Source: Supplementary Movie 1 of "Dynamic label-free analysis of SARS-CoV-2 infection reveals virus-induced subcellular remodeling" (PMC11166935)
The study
The authors film living human U2OS cells carrying the ACE2 receptor by holotomographic microscopy, which maps refractive index without dyes, and use machine learning to outline cells and organelles. They compare uninfected cells, cells infected with SARS-CoV-2 (Wuhan or Omicron BA.1), and cells expressing the fusogenic protein Syncytin-1.

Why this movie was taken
It is one of seven uninfected control movies (the label "M" presumably means mock). Right: refractive index signal in grey, a 2D maximal projection. Left: the same field with computed masks: nuclei cyan, nucleoli magenta, mitochondria red, lipid droplets green; white lines are presumably the cell outlines. The colours are software predictions, not fluorescent stains. The printed clock runs from 00h00 to 37h00; 75 frames suggest about 30 min per frame, although the paper states analysis every 12 min. Whether the clock starts at the start of imaging is not stated. Scale bar 20 µm.

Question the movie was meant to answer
How do cells and their nuclei, nucleoli, mitochondria and lipid droplets look and behave over time without virus or induced fusion, and do the masks follow them?

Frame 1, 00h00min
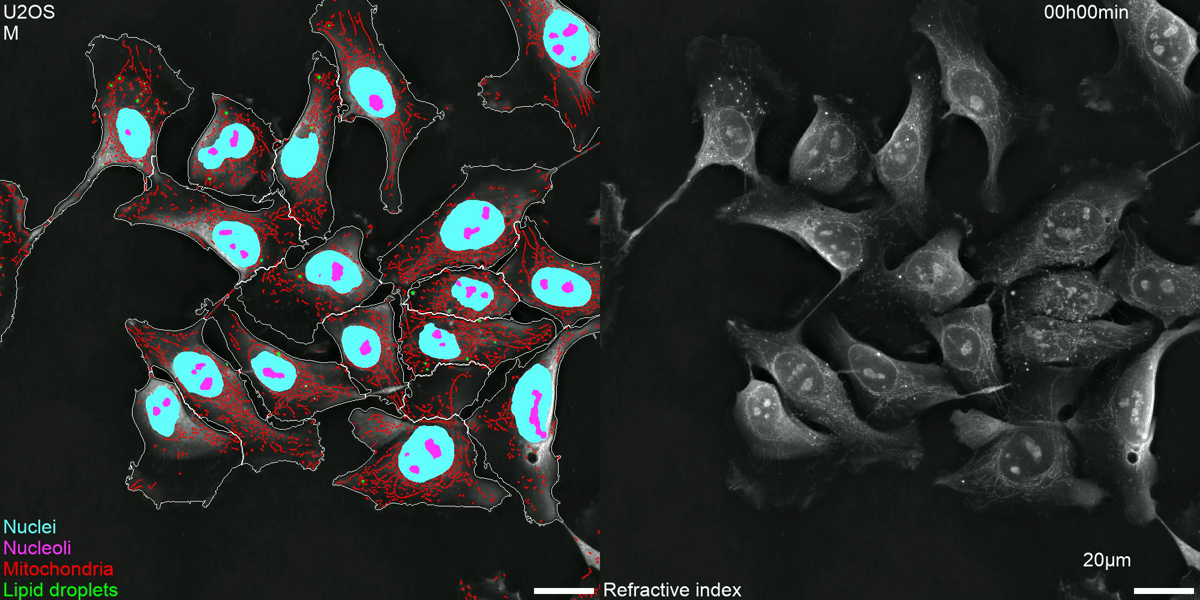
These are U2OS osteosarcoma cells, adherent and motile, engineered to carry ACE2, the receptor that SARS-CoV-2 spike engages for entry. Infected cells display spike on their surface and can fuse with ACE2-bearing neighbours into multinucleate syncytia. These cells presumably have neither virus nor fusogen, so the movie asks how they move, divide and arrange their organelles without either. Contrast comes from refractive index, which rises with the concentration of protein, nucleic acid and lipid. Nucleoli, the ribosome-making factories, therefore stand out within nuclei, and lipid droplets appear as bright points.

At the start the culture is subconfluent and in interphase: the cells lie spread and polarised, with broad lamellae and tapering tails, and none is rounded for mitosis. Nearly every outlined cell has a single nucleus, usually with one to four nucleoli, as expected of unfused cells actively making ribosomes. Mitochondria extend as threads and short rods from around the nucleus into the periphery, while lipid droplets are sparse, suggesting little stored fat. Central cells touch but keep separate borders. One outlined patch contains mitochondria but no nucleus; it is probably a neighbour's thin lamella cut off by the segmentation. One cell near the edge of the group holds a low-index vacuole beside its nucleus, of unknown origin.

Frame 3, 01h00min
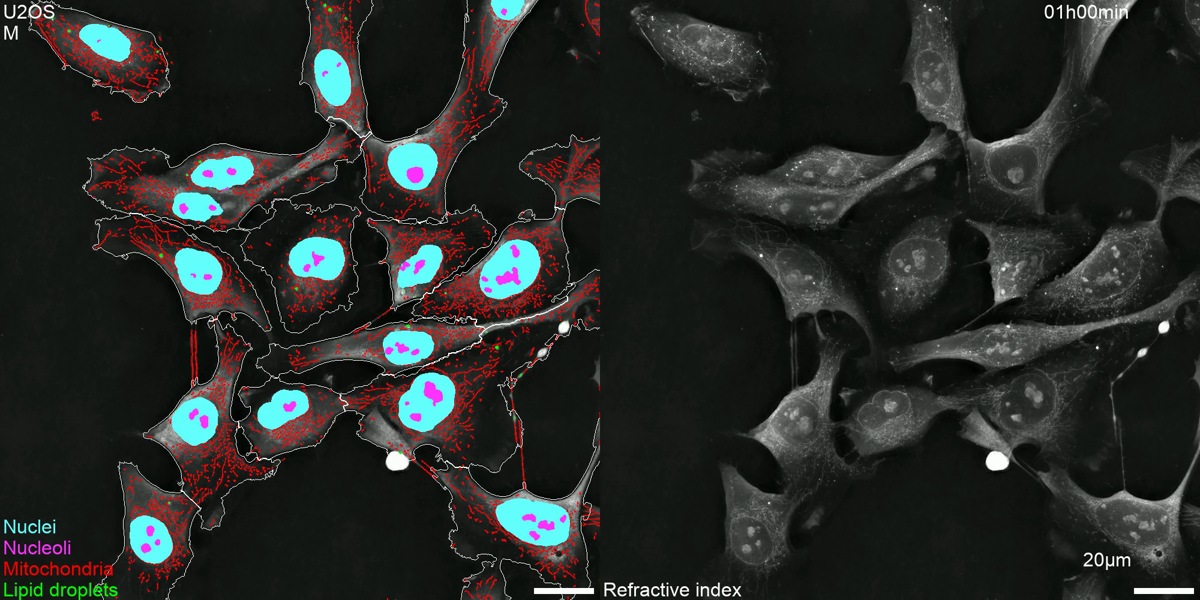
The cells are migrating and pulling apart from one another, each as a separate unit. Nuclei move roughly 10–30 µm per half hour, brisk for U2OS cells if the printed clock is right. Two once-adjacent cells have opened a gap spanned by two fine parallel threads, probably retraction fibres or membrane tethers. The masks call these mitochondria, although simple threads could produce the same contrast. One central cell has drawn into a long spindle, while its neighbour spreads lamella almost all around, consistent with actin-driven protrusion and rear contraction.

Two nuclei now share one outline near the top of the group. Both cells were outlined separately half an hour earlier, and their bodies remain distinguishable by refractive index, so they probably overlap rather than having fused.

Dense round bodies beside some cells may be debris or shed fragments. No cell is visibly dividing; nucleoli and thread-like mitochondria persist throughout this reshaping.

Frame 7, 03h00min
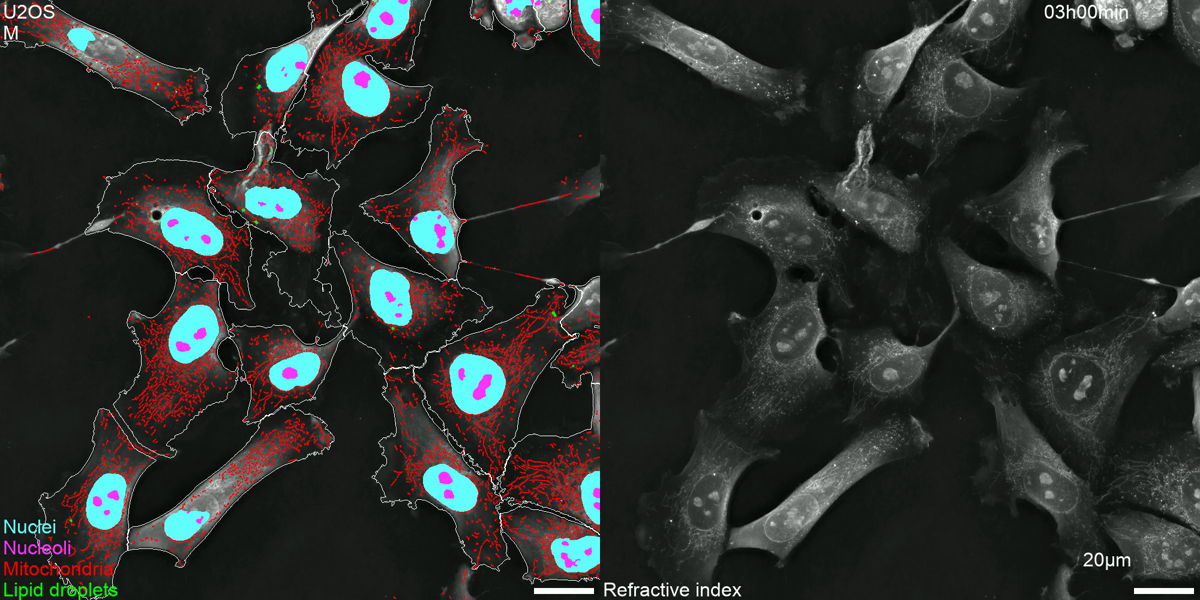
The two cells that shared an outline at one hour slide apart within the next half hour, each with its own nucleus, which supports overlap rather than fusion. The cells keep crawling, repeatedly making and breaking contacts. Some trail long, thin tails, probably because their rear adhesions release slowly while the front advances.

A cell at the upper edge is probably dividing. It is a compact, high-index sphere at 02h00 and 02h30, then two adjoining lobes by 03h00, with nuclear masks returning. That timing fits mitotic rounding followed by cytokinesis, but the field edge cuts it off and no chromosomes are resolved.

One cell forms bright, folded ribbons that narrow by 03h00, probably ruffled or retracting lamella. Another carries a low-index vacuole beside its nucleus, visible from about 02h00, possibly a macropinosome.

Nuclear masks cover only part of the nucleus in narrow, high-index cells and once split into two patches, so two patches alone do not prove a binucleate cell.

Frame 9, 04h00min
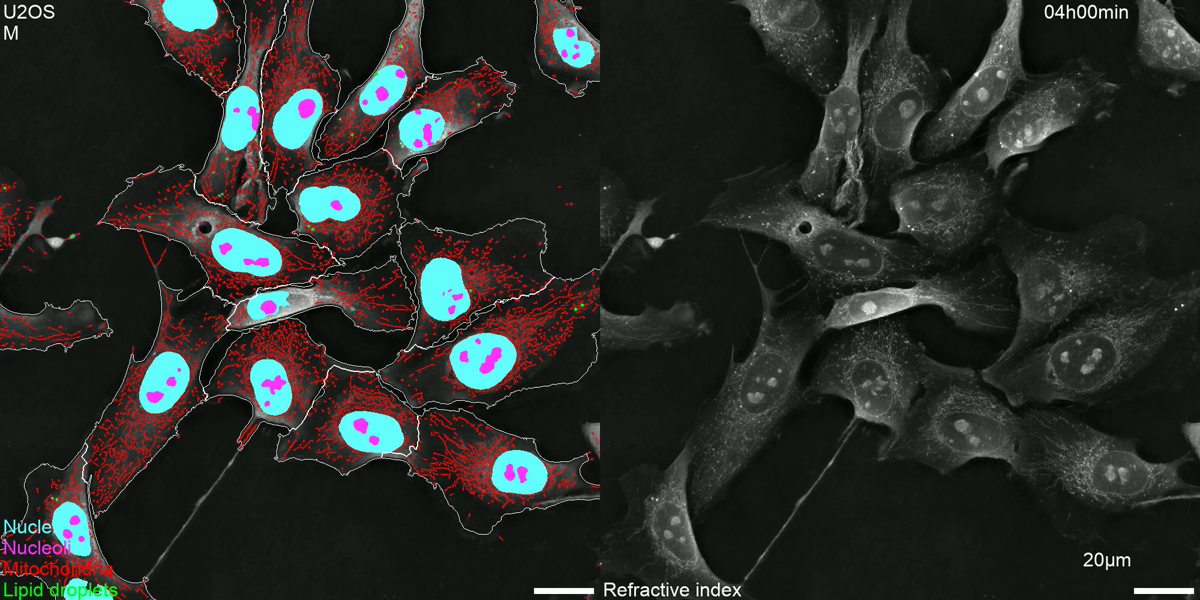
The cells are migrating individually, letting go at the rear as the front advances. The spindle cell at the lower edge of the group moves about 50 µm in the hour: it first spreads a broad front, then becomes compact while trailing a thin, straight thread back toward its former rear. That thread is probably a stretched tail with a slow-releasing adhesion. Another cell crawls some 30 µm toward the upper cells, and its long side tails disappear.

Between two other cells, a once well-spread cell narrows into a high-index spindle with a flat lamella at one end. It has probably thickened under contraction or crowding. A clear nucleolus argues against mitosis, and its nucleus is only partly masked.

The folded ribbons stay beside an upper neighbour as their presumed owner moves away, so the earlier assignment may be wrong; they could be that neighbour's lamella. The perinuclear vacuole travels with its cell, and its two-hour persistence makes a short-lived macropinosome less likely. No fusion is visible.

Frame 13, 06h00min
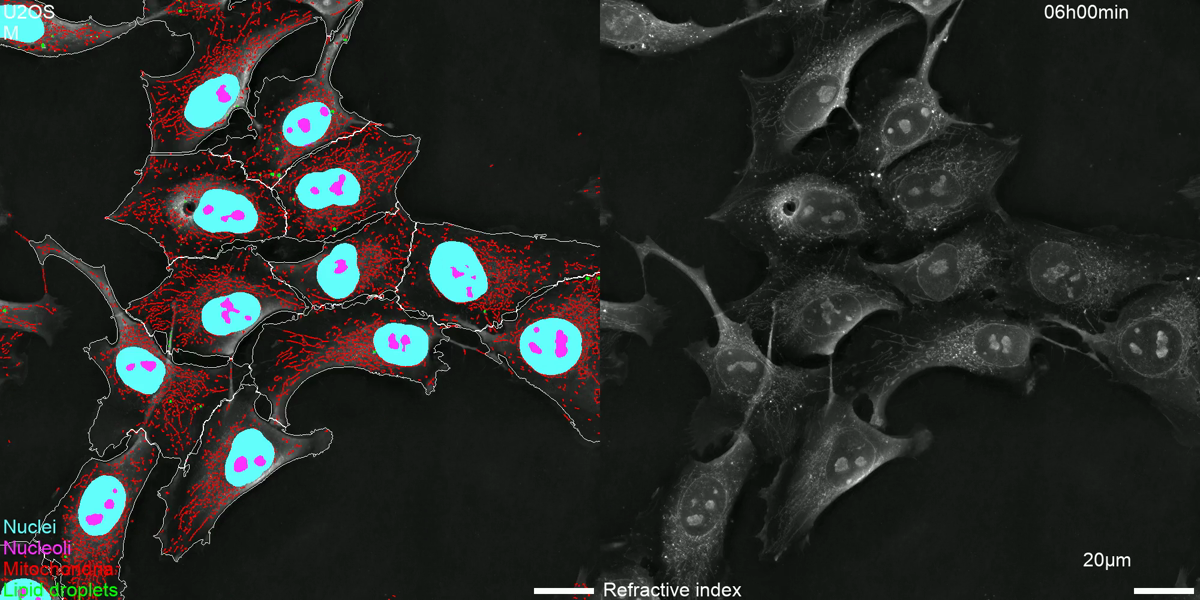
Cells are tightening into a more contiguous group while others leave or join, and cell-cell contact still leads to no visible fusion. The high-index spindle cell spreads back into a flat cell by 04h30, its single nucleus fully masked again. Its compaction was therefore a reversible shape change, probably contraction or squeezing between neighbours. The long tail thread also disappears by 04h30, and its cell spreads upward, as expected once a rear adhesion releases.

One cell crawls about 45 µm out of the group, while another enters from outside, trailing a long tail. The elongated cell below the group reverses direction after losing a tail; its mitochondria lie along its new axis, probably following microtubules.

The folded ribbons vanish by 05h00 as the upper neighbour spreads a broad lamella, supporting that cell as their owner. The vacuole persists, now ringed by denser cytoplasm. One straight strand is partly masked as lipid droplet, which its shape makes unlikely.

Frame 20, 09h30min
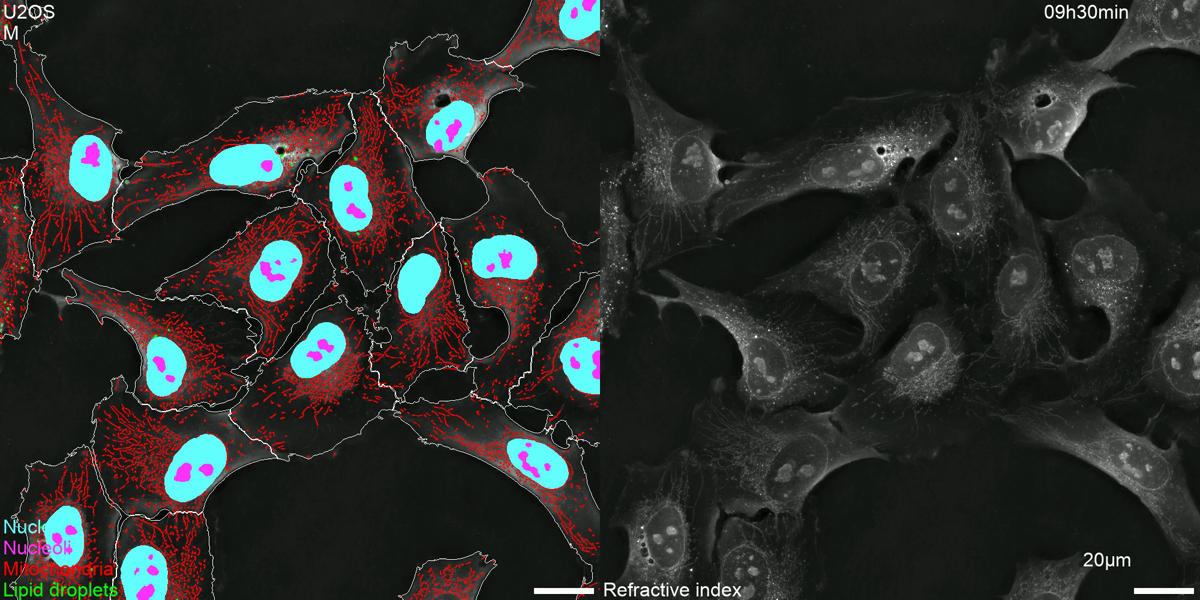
The uninfected cells keep rearranging their contacts, and each one comes out of these encounters with its own nucleus. They are also slowing: nuclei now move a median of about 7 µm per half hour, against about 14 µm in the first four hours, although there are no more nuclei in the field, so crowding is not an obvious cause. The upper cell that had pressed against the vacuole-bearing cell crawls away by 09h30, leaving only fine threads between them, as expected when adhesions peel apart. The vacuole-bearing cell was squeezed into a high-index arch at 08h30–09h00 and is now spreading again. Another cell compacted at 06h30 and flattened by 07h00 while moving about 35 µm. This again looks like contraction rather than mitosis, and no division is visible.

The tracked vacuole shrinks to a small dot by 08h00, while one in a cell arriving from the opposite side enlarges between 08h00 and 09h30. Such vacuoles are therefore dynamic, probably through fluid exchange or membrane fusion, and arise here presumably without virus.

The cell with the clearest droplet cluster leaves the field, so fewer masked droplets need not mean fat consumption. Similarly, one nucleus now lacks a nucleolar mask although its nucleolus remains visible by refractive index: a segmentation miss, not nucleolar loss.

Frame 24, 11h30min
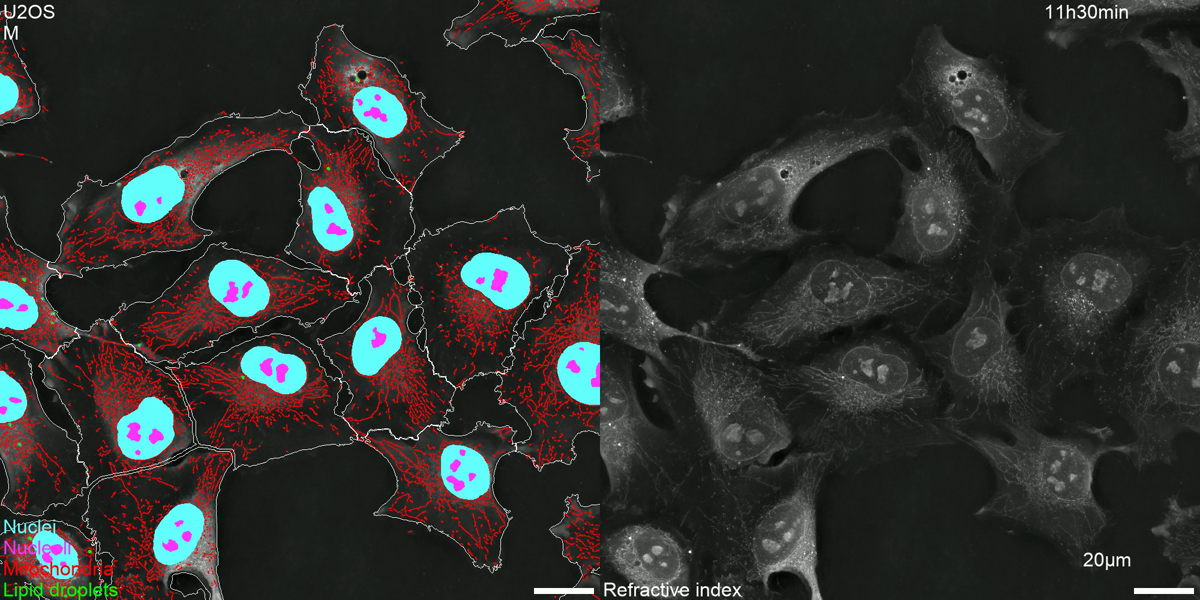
One cell left of centre reverses its direction of travel. At 09h30 it carries a narrow, high-index tail opposite a broad lamella; over the next hour it widens the tail side into a front, with mitochondria extending into it, and by 11h00 its former front has narrowed into a dense strand. Its nucleus covers most of a roughly 50 µm path in the last hour, probably once the new rear contracts and lets go. The strand persists at 11h30. The cell below spreads lamella into the vacated space, perhaps because contact no longer restrains it.

Two other pairs also separate or gape apart. The elongated cell above bends around a widening hole, and its upper-left neighbour crawls away.

The arriving cell's vacuole shrinks by 10h30 and enlarges again by 11h30, supporting dynamic fluid exchange. The nucleus lacking a nucleolar mask regains it by 10h00, confirming a miss. Neither division nor fusion is visible.

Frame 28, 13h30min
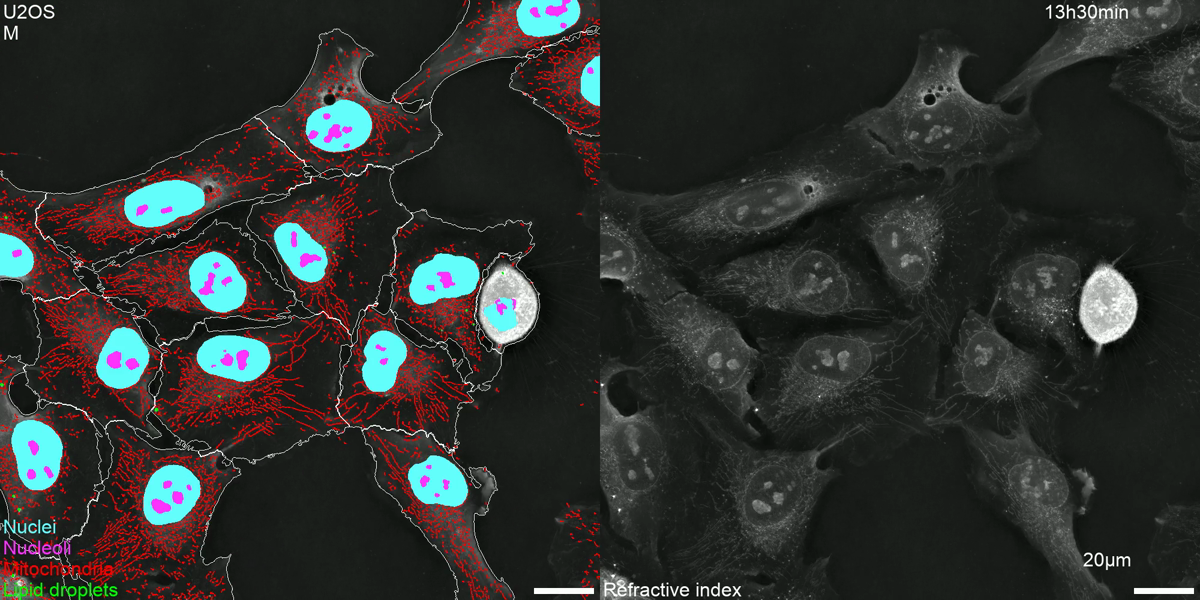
A cell at the right margin of the group rounds up, probably entering mitosis. At 13h00 a tall, spread cell with one nucleus and clear nucleoli occupies that region; by 13h30 it is gone and a compact, high-index cell sits about 30 µm inward, most simply the same cell drawn in. Fine filaments at its poles look like retraction fibres, which in other cells anchor rounding cells to the substrate. Cortical actomyosin contraction and osmotic pressure probably drive this. No chromosomes are resolved, so apoptotic rounding remains possible until it divides, blebs or respreads. The nuclear and nucleolar patches predicted inside it are doubtful: its thickness raises the index throughout, and mitosis would dismantle both structures.

Meanwhile the neighbours close ranks. Spreading lamellae shrink the left-hand gap steadily until it is nearly closed at 13h30. The upper-central cell narrows at 12h00, then respreads into the hole beneath the elongated cell. Each flat cell keeps a single nucleus. The upper cell now carries several vacuoles beside its large one.

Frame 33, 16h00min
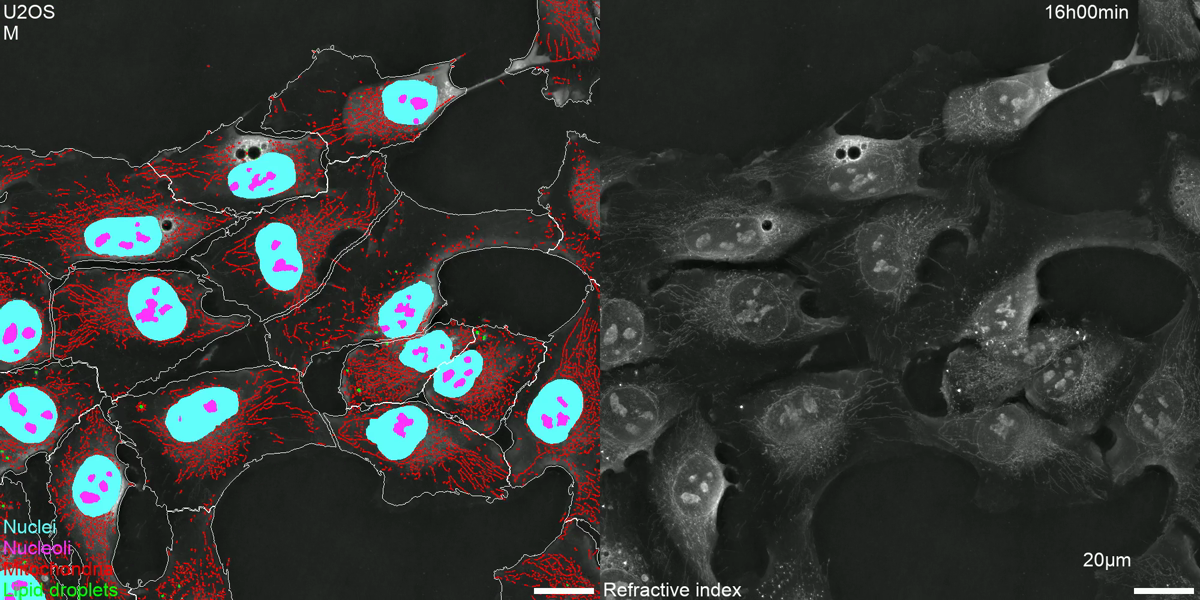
The cell that rounded up was in mitosis: by 14h00 it has cleaved into two joined, high-index spheres without nuclear masks, ruling out simple apoptotic rounding. Both daughters flatten by 14h30, as cortical tension presumably falls and adhesions re-form. Each already has a small nucleus with several dense spots, probably nucleoli reassembling as rRNA transcription resumes. The nuclei enlarge by 16h00, probably through chromatin decondensation and protein import. The nuclear patch masked at 13h30 was therefore probably false.

The daughters settle against their neighbour, bringing three nuclei into a tight cluster that could resemble a syncytium. Their history instead points to division plus crowding; the refractive-index seam and outline between the daughters suggest separate cells. The neighbour meanwhile spreads a long lamella around a gap.

Elsewhere, a cell left of centre compacts at 14h30 and respreads by 15h30, keeping clear nucleoli, so it was not dividing. The upper cell's vacuoles resolve into two large ones, while the elongated cell's vacuole becomes indistinct and then reappears, again suggesting fluid exchange.

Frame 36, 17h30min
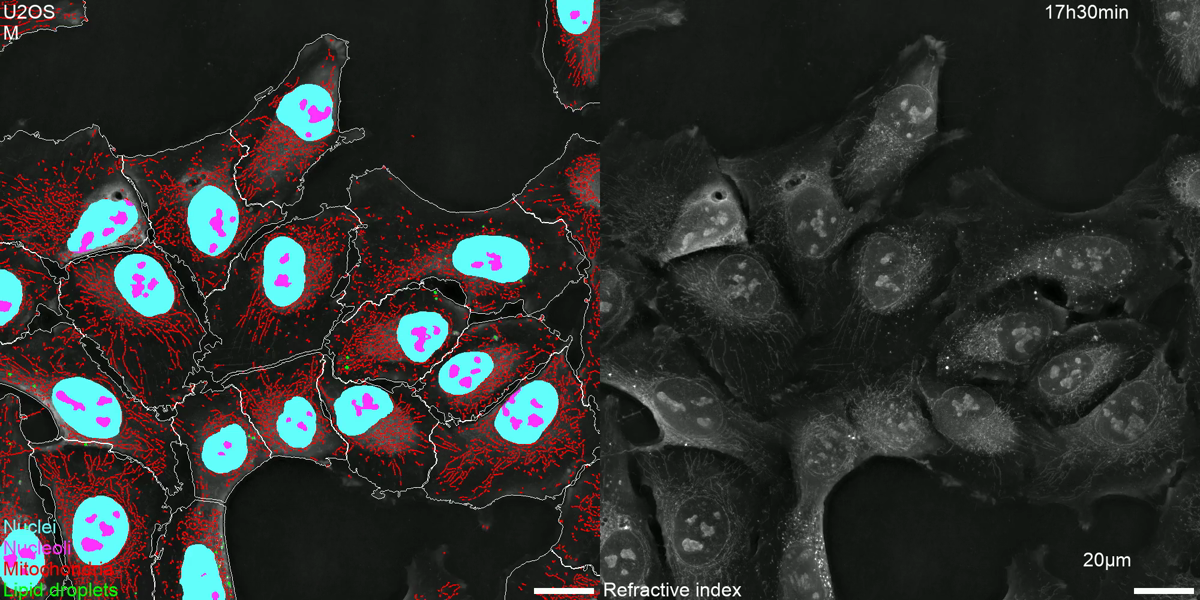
A second cell completes division, at the same pace as the first. The flat lower-central cell retracts into a dense teardrop by 16h30, leaving faint fibres on the substrate where it had spread. It is two high-index spheres by 17h00, and by 17h30 two spread daughters with small nuclei and visible nucleoli. The daughters thus respread and regain nuclei and nucleoli within about half an hour, presumably as cortical tension falls, adhesions re-form and nuclear envelopes reassemble, none of which is reported directly. The nuclear patch masked at 16h30 is uncertain, and missing masks in the spheres probably reflect thickness rather than lost mitochondria. Neighbours spread lamellae into the vacated space before the daughters reclaim part of it.

The earlier three-nucleus cluster breaks up: the neighbour's nucleus moves about 30 µm away, and a gap opens between the first two daughters. This strongly supports division plus crowding over a syncytium.

The upper cell's two round vacuoles collapse into irregular remnants by 16h30, probably losing fluid. Farther up, a neighbour's taut tail disappears by 17h00 as that cell respreads, consistent with rear release.

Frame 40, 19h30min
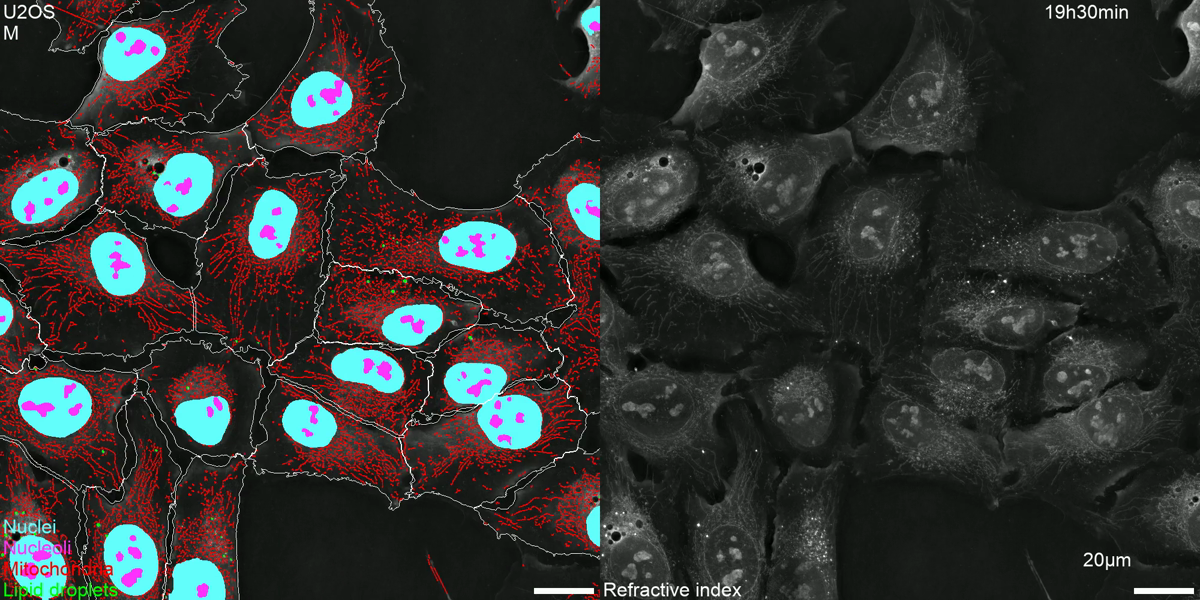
The newest daughters move apart as single-nucleus cells. Their nuclei go from about 25 to 35 µm apart and grow modestly, and a gap lies between them by 19h30, so cytokinesis left no lasting shared cytoplasm. The left daughter's nuclear mask is bilobed at 18h00, narrow at 18h30 and rounded at 19h00. A soft new nucleus deforming as the cell moves is plausible, though mask error may contribute.

Other contacts peel apart. The uppermost cell broadens into a fan while its rear edge arches off its neighbours by 18h30. Fine fibres span the gap at 19h00 and are mostly gone at 19h30, suggesting late release of the last adhesions. Another hole opens between two flat cells in the last half hour, and a cell enters from above.

The upper cell's collapsed vacuoles return as several round ones by 19h00–19h30, so their collapse was reversible, probably by fluid refilling.

At right, two nuclear masks touch, but their cells keep separate outlines: crowding, not evident fusion.

